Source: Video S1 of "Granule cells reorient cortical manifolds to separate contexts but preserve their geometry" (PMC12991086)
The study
The authors train water-restricted, head-fixed mice in parallel on two water-rewarded tasks, pushing a robotic handle with the left forepaw or running on a ball through a virtual track, and compare activity in premotor cortex and cerebellum across the tasks.

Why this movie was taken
It shows the raw simultaneous two-photon recording from two brain sites in a behaving mouse. Left panel: layer 5 pyramidal tract neurons projecting to the pons, in right premotor cortex, about 600-800 µm deep, expressing the calcium indicator jRGECO1a by viral injection. Right panel: cerebellar granule cells (left lobules simplex, crus I and crus II), about 100-200 µm deep, expressing GCaMP6f in Math1-Cre;Ai93;ztTA mice. Both indicators brighten when calcium rises. The caption calls them red and green, but this file is shown in grey. Images were acquired at 30 Hz; playback is 2x speed. No clock or scale bar is visible in the frames supplied, and the task being performed is not stated.

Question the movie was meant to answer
Can individual cells be seen in both regions at once during behavior, and how does their fluorescence vary over time in each?

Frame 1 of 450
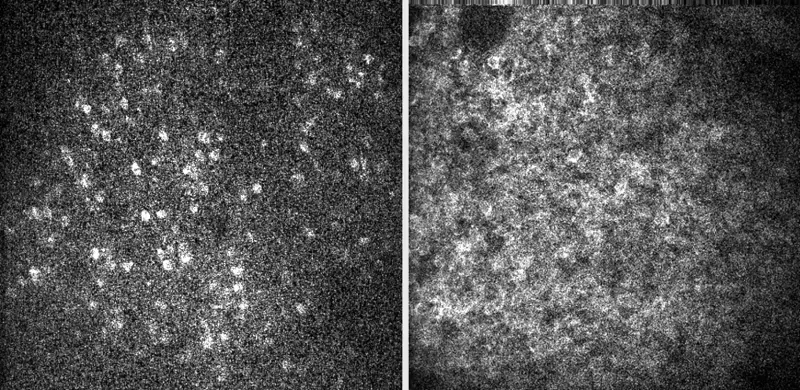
The movie follows two stations of one loop in a behaving mouse. Layer 5 pyramidal tract neurons in right premotor cortex send spikes to the pons, whose mossy fibres mostly cross to the left cerebellum and excite granule cells. In other work, granule cells have been shown to pass this input through parallel fibres to Purkinje cells, while cerebellar output returns to cortex via thalamus. The left cerebellum also serves the left forepaw, the limb that pushes the handle. Because spiking lets calcium in, jRGECO1a and GCaMP6f report activity at both ends, so the recording can test which cells are active and whether the two populations vary together.

At this instant, dozens of pyramidal tract somata stand apart against dim neuropil, as expected from viral labelling of one projection class. A few have darker centres, probably nuclei that largely exclude the indicator. Granule cells, tiny and tightly packed, instead form an almost continuous mottled sheet in which only a few ring-like somata can be picked out; the dark round gap at its edge is probably a blood vessel. One frame cannot separate firing from strong expression or resting calcium, so the bright cells are not yet demonstrably active.

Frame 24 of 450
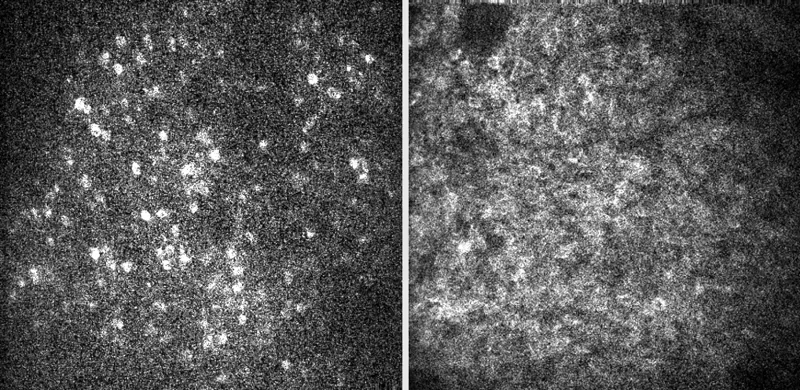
A scattered group of pyramidal tract neurons begins firing almost together near the end of the interval, so several cells whose activity was uncertain in the first frame can now be called active. About eight somata, spread across the field, start to brighten around frames 19-20 and are still bright or climbing at the end, while about as many dim and most hold steady. That mixture, with every cell fixed in place, argues against brain movement or a field-wide shift in brightness. The shared onset probably reflects input arriving at one behavioural moment. In mouse visual cortex jRGECO1a took about 0.4 s to fall by half after a stimulus (PMC4846379), so a dimming cell has probably slowed or stopped firing rather than been abruptly silenced.

Granule cells change more locally. One small group brightens within the first several frames and fades just as the cortical onset begins, while a compact spot beside it brightens by mid-interval and persists, probably through separate local mossy fibre drive. No population-wide surge links the two sites.

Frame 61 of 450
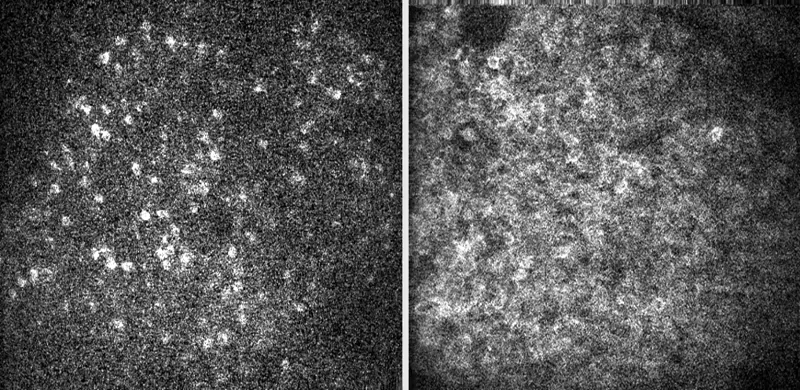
The active subset of pyramidal tract neurons is turning over: several cells that were bright have dimmed, and a smaller number are rising. A bright pair and a short column of somata fade early, an isolated soma dims alongside them, and another pair declines more gradually. One neuron stays bright through mid-interval before weakening, while a few others brighten only towards the end. Nearby somata barely change, so this probably reflects cell-specific bursts and pauses, with indicator decay stretching each burst, rather than bleaching or a focus shift.

Individual granule cells now show clearer responses. One near the sheet's far margin from the vessel starts to brighten late and stands out by the end, and a ring-like soma emerges inside a dim patch. Both probably received enough mossy fibre excitation to spike, while the surrounding sheet changes little. The earlier bright granule cluster did not persist: it faded quickly, then partly recovered, suggesting renewed input. The late onsets at both sites overlap, but that alone does not show coupling.

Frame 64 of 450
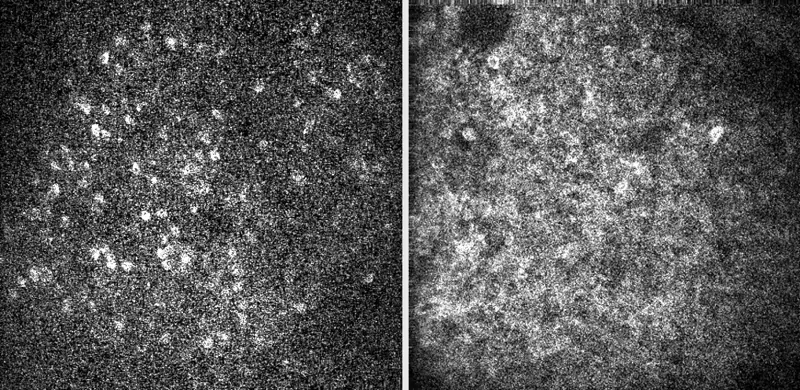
Two granule cells are still accumulating calcium, which strengthens the earlier reading that both received enough mossy fibre drive to spike. The cell near the sheet's far margin brightens across these few frames and becomes the brightest soma in the field, and the ring-like cell in the dim patch gains more modestly. Their neighbours do not rise with them, so focus shift is an unlikely cause. A continuing climb probably reflects a short burst of spikes summing in GCaMP6f, although the indicator's own rise time could stretch a briefer event.

Most pyramidal tract neurons keep their brightness over such a short interval, as expected from jRGECO1a's slower decay. One soma near the field's outer edge emerges gradually, probably as it begins firing, while a few others weaken, including the smaller member of a bright pair. The premotor image becomes grainier at the end, so these small dimmings are tentative. The overlapping rises involve too few cells to show coordination between the regions.

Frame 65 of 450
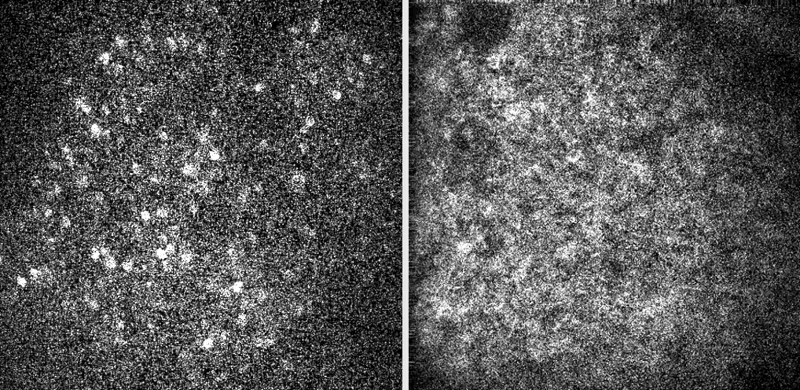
This step joins two separate moments of recording, so it should not be read as synchronous activity in the two regions. The granule cell that had just become the brightest in its field drops to near its neighbours in a single frame, and so does the ring-like soma in the dim patch, while the ring-like soma near the vessel persists. Calcium extrusion and GCaMP6f decay normally take on the order of a hundred milliseconds or more, too slow for this if the frames are consecutive at 30 Hz. The displayed images also appear to be running averages of about four frames, so within one stretch of recording no real event could switch this abruptly.

Pyramidal tract neurons change in the same step: one dim soma and another near the field's edge become bright, while several others fade despite jRGECO1a's slow decay. Many somata keep their positions, as does the vessel, so the same fields are still in view. The new pattern therefore shows different active subsets at another time, possibly another trial or task, and reveals nothing about coupling.

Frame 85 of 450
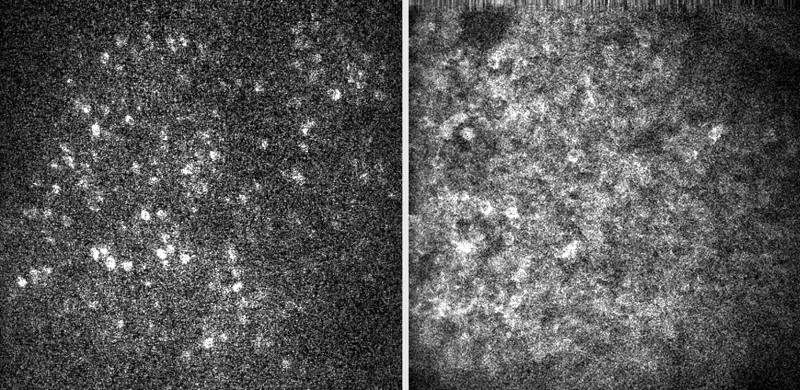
Two granule cells, the ring-like soma in the dim patch and the cell at the sheet's far margin, brighten together again late in the interval. Having climbed together before the apparent break, this widely spaced pair may respond to the same recurring behavioural phase, through shared or similarly timed mossy fibre input. Two ring-like somata farther from the vessel also emerge around then. Another granule cell flared only briefly earlier, and a persistent bright one weakens as these rise. The changing image edge suggests tissue displacement, however, so a focus shift could contribute.

Pyramidal tract neurons follow a different course: more somata stand out early, including a short chain and a column, then many dim gradually by the end, probably as firing falls and jRGECO1a decays. Less grain exaggerates the initial gain. Cortical dimming while some granule cells rise argues against one common brightness change, but a single sequence cannot show that one population drives the other.

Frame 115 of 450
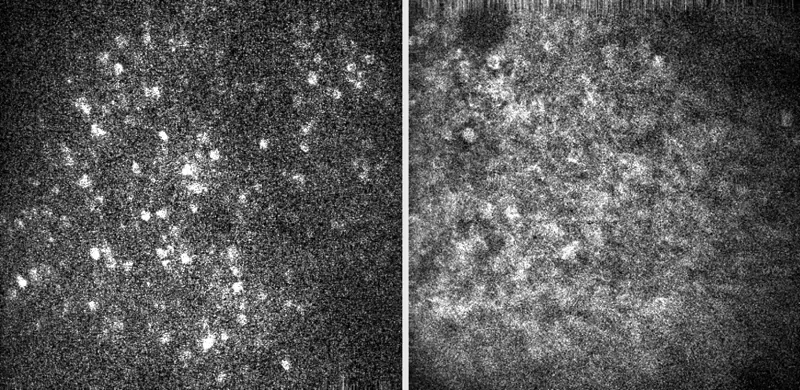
Pyramidal tract neurons jump into activity together at the end of the interval, after a wave of granule cell activity has begun to subside. From about frame 111, roughly eleven somata, central and outlying, brighten within five frames while only a couple dim. They include cells that rose together near frame 20, so a recurring behavioural moment probably recruits the same output neurons. Until then most cortical cells hold or dim, and in the short chain one member recovers while the others stay dim.

Granule cells peak earlier and in a staggered way. Two somata of the row below the dim patch brighten and fade before the cortical jump, but a third stays bright to the end. Beside the patch, one cell flares at mid-interval and is gone soon afterwards; the far-margin cell and its neighbours rise early and decline, and the whole sheet ends dimmer. Neighbouring cells probably share some mossy fibre drive, with inputs arriving at slightly different times.

The ring-like soma in the dim patch fades and reappears without its far-margin partner, which weakens the idea that the two share one input. The sites move in opposite directions here, although one sequence cannot establish a lag.

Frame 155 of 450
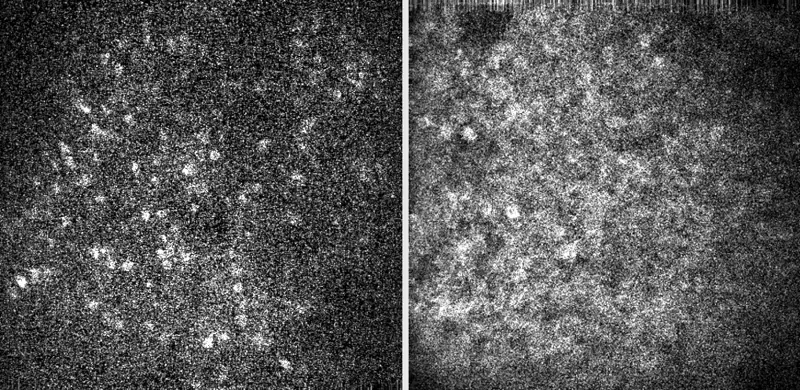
Pyramidal tract neurons sustain and then lose the activity that began together at frame 111. The recruited group is brightest around frames 116-122 and falls to half over roughly the next fifteen frames, as expected when firing wanes and jRGECO1a decays. A double soma fades first, while cells near it and in a lower cluster peak later, so the shared onset is followed by cell-specific durations. The steep final dimming coincides with noisier images, where fewer frames are averaged, so only the decline before it is secure.

Most granule cells stay dim just after the cortical onset, but two respond: one deep in the sheet and one at its extreme edge brighten to a peak around frames 117-122 and then fade. Somata in the row below the dim patch brighten afterwards, probably from newly arriving mossy fibre drive; one is falling by the end while its neighbour is at its brightest. The ring-like soma in the dim patch, faint through the middle, returns in the last few frames as the image edge moves. The cells around it largely keep their pattern, so a focus shift alone explains its brightening poorly, though it may contribute.

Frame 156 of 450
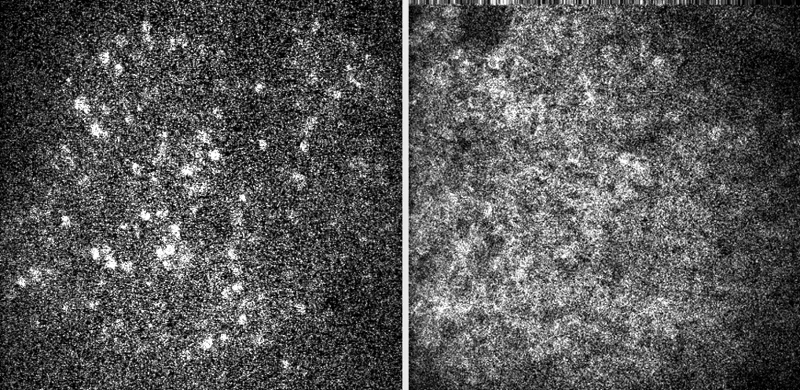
The recording steps back in time here, so neither population is making a biological transition. Both fields now closely resemble their own appearance about 26 frames earlier, around frames 130-132, which suggests that a second excerpt overlaps the end of the first. Pyramidal tract neurons that had been fading, including a close pair, look brighter again because they are shown nearer the height of the group's activity; a few others dim because they had not yet brightened at that moment.

Granule cells fit the same explanation. The ring-like soma in the dim patch and the bright soma in the row below it were still faint around frame 130, and so they disappear in a single frame, faster than GCaMP6f could clear calcium in 33 ms. Many somata keep their places at both sites, confirming that the fields have not moved. A simultaneous jump across two brain regions would look like strong coupling, but here both regions change together only because the same moment of recording is shown again.

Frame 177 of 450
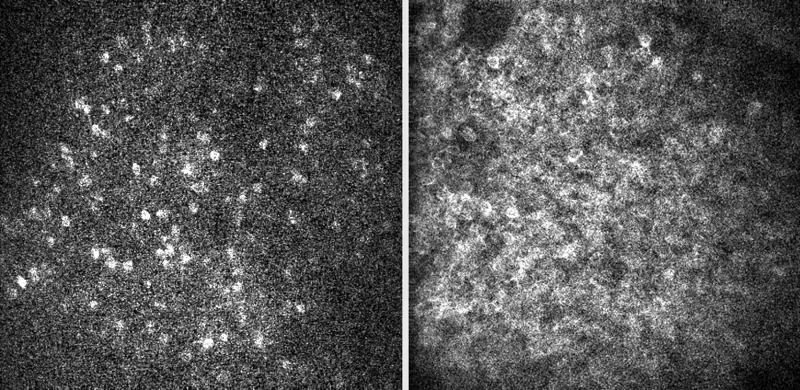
Neither population does anything new in this interval, because the footage repeats what was already shown about 26 frames earlier. Pyramidal tract neurons pass again through the waning of the group activity that began at frame 111, dimming cell by cell down to matching image noise. Granule cells again brighten in the row below the dim patch, one soma near mid-interval and its neighbour towards the end, and the far-margin cell again brightens modestly. These are the same mossy fibre-driven responses seen once already, not a second bout, so they add no evidence that the input recurs.

The repeat still helps the interpretation. Both sites are replayed by nearly the same interval, which fits two overlapping excerpts cut from one continuous recording, as would happen if fixed windows were placed around events that occurred close together. Cortical cells falling while some granule cells brighten therefore remains a single observation, and it establishes neither inhibition nor a lag.

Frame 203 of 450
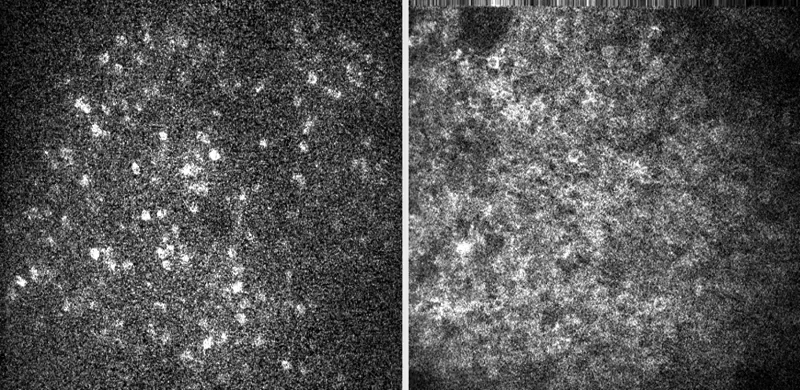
Pyramidal tract neurons begin a third joint rise in the last two frames. A few frames into the interval the replay ends and new recording begins, and cortical activity then partly recovers: central somata brighten by mid-interval, and one in the lower-left group strengthens and holds. From about frame 202, outlying and central cells climb together, led by a soma that also brightened near frames 20 and 111. This onset sits at the same place within its excerpt as the one near 111, which makes a recurring behavioural event the likely cause.

Granule cell activity shifts from one local group to another before that onset. A soma in the row below the dim patch is brightest early and fades over several frames, at a pace consistent with falling GCaMP6f calcium, and the ring-like soma in the dim patch brightens briefly and fades. A cell at the sheet's extreme edge rises and is gone before the cortical rise. A compact spot just below the row builds steadily to become the brightest there, probably through repeated mossy fibre drive. Its blurred shape could be one soma, or dendrites converging on one mossy fibre terminal. Overall the sheet dims.

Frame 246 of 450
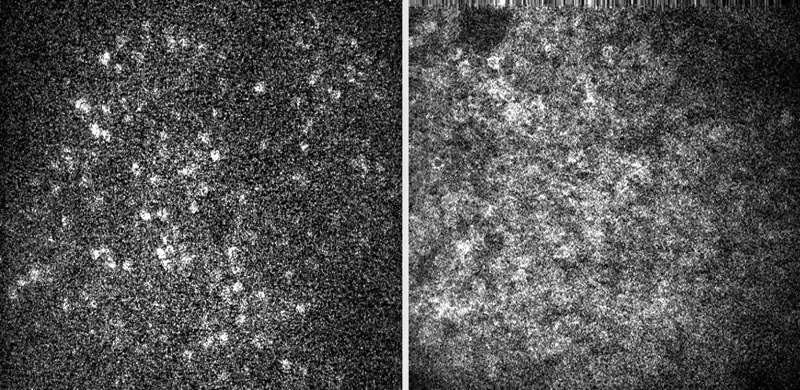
Pyramidal tract neurons complete the joint rise that began at frame 202, then return to trading activity within small groups. Central, lower and outlying somata are at their brightest between about frames 205 and 217, including cells that rose together near frames 20 and 111, and they fade over the following frames as jRGECO1a decays. The same neurons responding a third time at the same place in an excerpt is best explained by a repeated behavioural event. Afterwards, in the lower-left cluster, the brightest soma weakens while an adjacent member strengthens, which fits separate firing histories.

Granule cells as a whole are dimmest around frame 210, while the cortical group is bright. The deep granule cell that followed the earlier cortical onset brightens again near frames 208-212, an exception that probably receives event-timed mossy fibre input. The compact spot below the row fades as its drive drops. The cell at the sheet's extreme edge rises twice, near frames 217 and 225, nearly vanishes and then partly recovers, whereas the far-margin cell stays dim. The ring-like soma and its neighbour in the dim patch brighten in turn at mid-interval, when the image edge moves, so focus change could contribute.

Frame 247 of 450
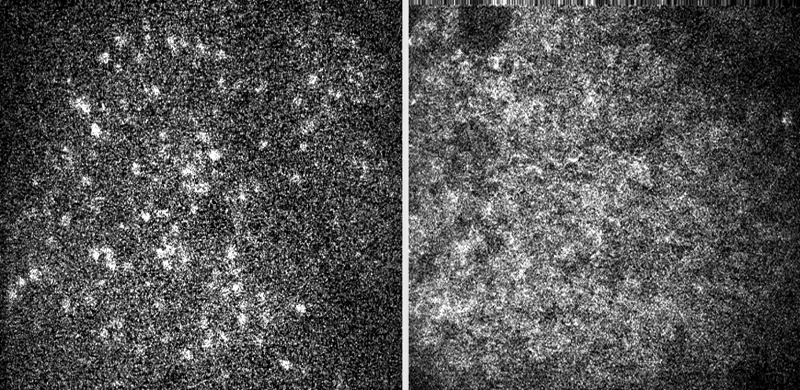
The recording steps back in time again, so the abrupt change in both populations is another overlap between excerpts. Both fields now match their own appearance about 31-32 frames earlier, near frames 215-216. Pyramidal tract neurons of the recruited group brighten in one frame because they are shown again during their joint activity, while a bright isolated soma and one member of a bright pair drop because they had not yet strengthened then. The cell at the granule sheet's extreme edge is brighter for the same reason.

The three breaks, at frames 65, 156 and 247, are exactly 91 frames apart, and the last two excerpts each begin inside footage already shown. That pattern fits fixed windows, each about 3 s long if the frames were acquired at 30 Hz, cut around events that recurred closer together than one window length. The cortical rises near 111 and 202 fall near the middle of their windows, as expected if the windows are centred on the event that recruits those neurons. What that event is cannot be read from these images.

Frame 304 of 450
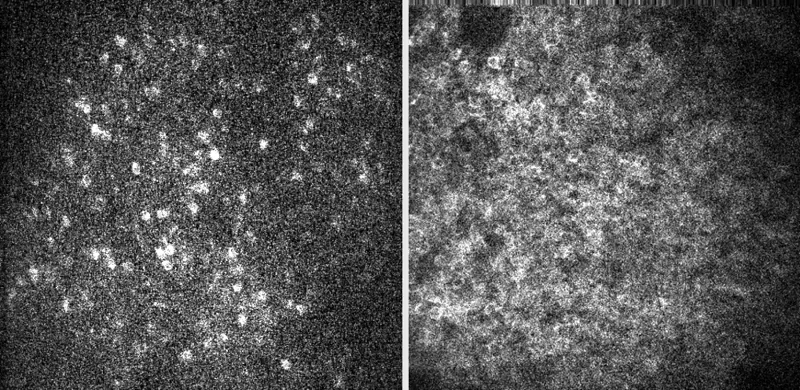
Pyramidal tract neurons fire together a fourth time near the end of the interval. The first third repeats footage already shown, so the fading of outer cells and the apparent first bout of a sparsely surrounded soma there are the tail of the joint rise at frame 202. New recording follows, and from about frame 293 roughly eleven somata brighten strongly while about seven dim. The sparsely surrounded soma, its outlying partners and a double soma all took part in earlier rises, and the onset again falls mid-window, so these neurons are probably locked to the repeated event.

Granule cells mostly stay quiet. The cell at the sheet's extreme edge gradually fades once new recording begins and is lost around the cortical onset, probably as its mossy fibre drive wanes. The deep cell that followed two earlier onsets again brightens within a few frames of this one and peaks near frame 297, which strengthens the case for event-timed input to it. The ring-like soma in the dim patch appears only in the repeated stretch. The sheet as a whole barely changes across this event, unlike its dimming after frames 111 and 202.

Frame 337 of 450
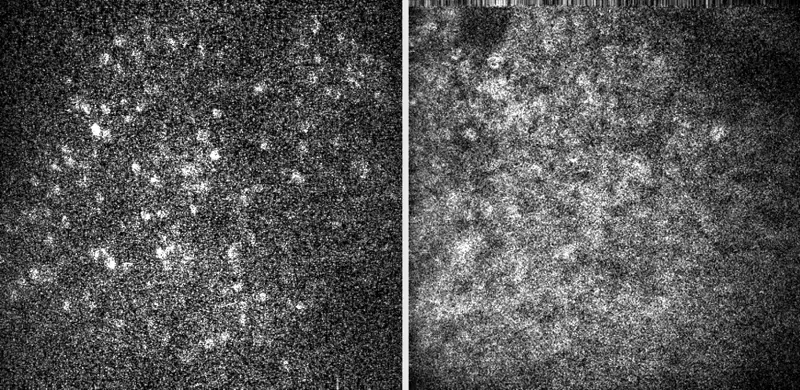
Pyramidal tract neurons continue shifting activity between subsets. An isolated soma and one outlying cell fade gradually, and the lower column holds for about half the interval before weakening. Meanwhile the outer-margin chain regains brightness, one member of the lower-left group strengthens, and a soma to one side of the central cells emerges and persists. These opposing changes again suggest cell-specific firing. The central cluster's final dimming is less secure because the last image is grainier.

Granule cells are quiet until late. The far-margin cell starts to recover shortly before the end, then becomes one of the brightest in the sheet, probably through renewed mossy fibre drive. The ring-like soma in the dim patch appears by the last frame, and a patch below it brightens. Both cells also rose together just before the first break, so I discarded shared timing too quickly: they may respond to the same behavioural phase. Late haziness and a slight edge shift still leave focus change possible, especially for the ring-like cell.

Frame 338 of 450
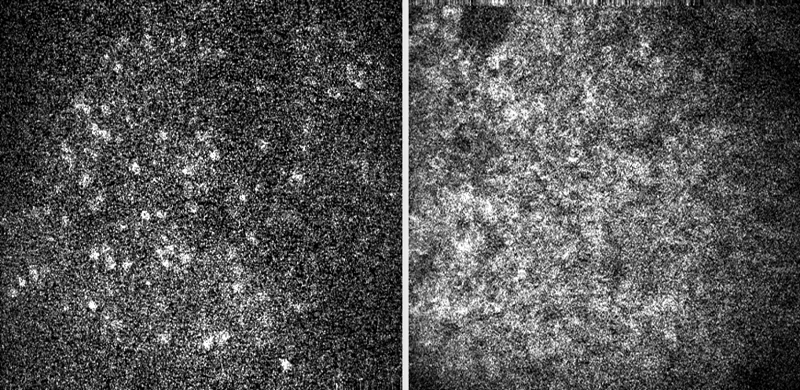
A fourth break falls here, exactly 91 frames after the last, so the abrupt change is again a join between excerpts rather than a response. This time neither field repeats earlier footage, so the new window follows after a gap. Pyramidal tract neurons change active subset within one frame. An isolated soma and a bright central one drop sharply and several others almost disappear, while a soma at the lower margin, another below the lower-left group and a small central one become bright. jRGECO1a decays too slowly for such losses in 33 ms. Several central somata keep their places, so the same population is still in view. The images are noisier at each join because fewer frames are averaged there, so small dimmings are not secure pauses.

Among granule cells, the far-margin cell and the ring-like soma in the dim patch fade, while a soma in the row below the patch becomes bright; the ring-like soma near the vessel persists, so focus was not broadly lost. The two that fade also rose late and vanished together at the first break, so they may share a behavioural phase. The simultaneous jump says nothing about coupling.

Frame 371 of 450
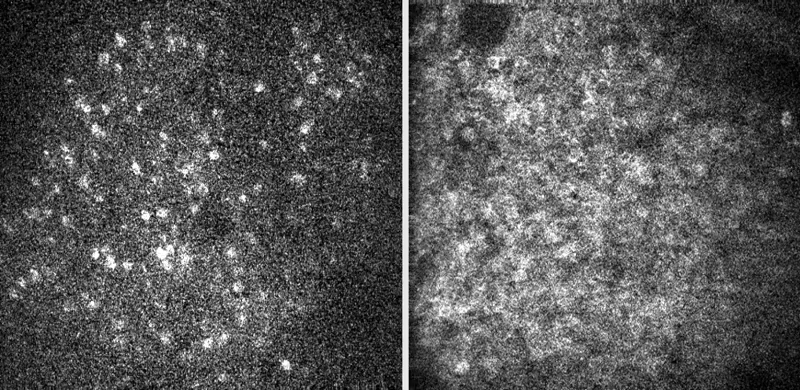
Granule cells are being recruited in sequence. The row below the dim patch flares first, with two neighbouring somata bright early and much dimmer by about a third of the way through, as expected when mossy fibre drive drops and GCaMP6f calcium clears. The ring-like soma inside the dim patch then peaks around mid-interval together with a second rise in one of the row somata, and both weaken. The image edge is little displaced and the surrounding cells keep their pattern during that peak, so it is probably real calcium. Two cells toward and at the far margin brighten at different times: one flashes early and again near mid-interval, while the cell at the extreme edge brightens only as the dim-patch soma fades, which weakens a tight shared timing. The final edge shift leaves a late bright soma at the near margin ambiguous.

Pyramidal tract neurons follow longer courses. The lower-margin soma stays bright, and one outlying cell brightens early, then declines. At the end an isolated soma and about a dozen others brighten together, probably reflecting renewed firing before the mid-window event has occurred in this excerpt. The granule sheet shows no matching surge.

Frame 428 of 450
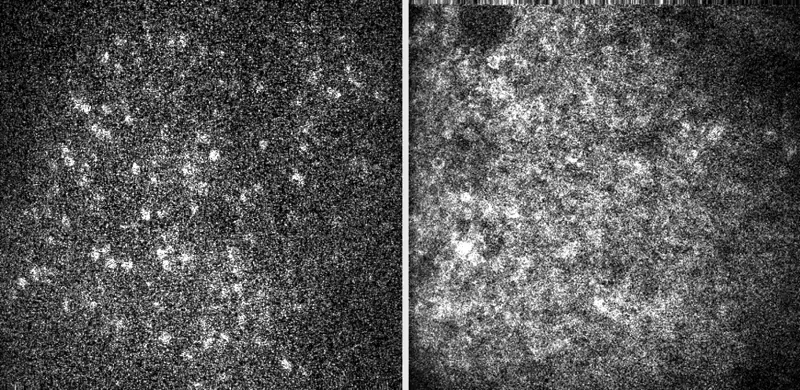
Pyramidal tract neurons fire together a fifth time, again at the middle of the window. From about frame 384, central and outlying somata that joined the earlier rises brighten within several frames, hold for a while and then weaken by the end, probably through a bout of firing locked to the repeated event. Other cells dim at the same onset, so this is selective recruitment. The last image is noisier, so only the dimming before it is secure.

Granule cells do the reverse. Several are bright up to the cortical onset, the sheet blurs briefly at frame 384 as the tissue moves out of focus, and when sharpness returns the sheet is about 6% dimmer than before. Similar dimming followed the onsets near 111 and 202. In other work granule cell activity built up until reward and ended with it (PMC11343686, PMC12889654), so anticipation ending is one possibility, and stopping movement is another. The deep event-timed cell is again an exception, peaking near frame 391.

The patch below the row then climbs from about frame 410 with a soma above it, while the image edge is still at rest, so renewed mossy fibre drive explains it better than focus shift. Several far-margin cells join at the end.

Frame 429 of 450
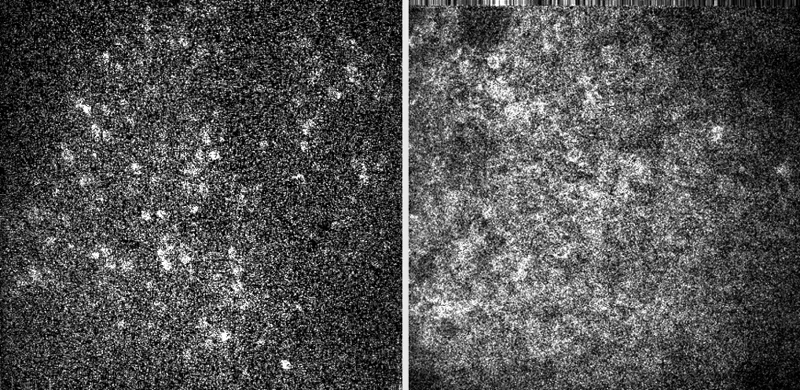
The jump to another excerpt falls here, again 91 frames after the last, so the sudden change in both populations is not a biological transition. Granule cells lose the irregular patch and the bright somata in the row above it within one frame, faster than GCaMP6f calcium could clear in 33 ms. One far-margin cell stays bright while its neighbours fade, a cell nearer the sheet's edge appears, the ring-like soma near the vessel persists, and a ring-like soma becomes clearer in mid-sheet. This selective change fits a different active subset, and the persistent cells argue against a broad loss of focus.

Pyramidal tract neurons also change unevenly: an isolated soma and a near-margin cell almost disappear, while a few outlying cells and one low in the field emerge. The lower-margin soma and several central cells persist, so the same population is being sampled. The excerpts are probably windows placed around a repeated behavioural event rather than arbitrary blocks, because two of them overlap and the same pyramidal tract neurons rose together mid-window each time. Whether that event is a push, a reward or something else is not shown.

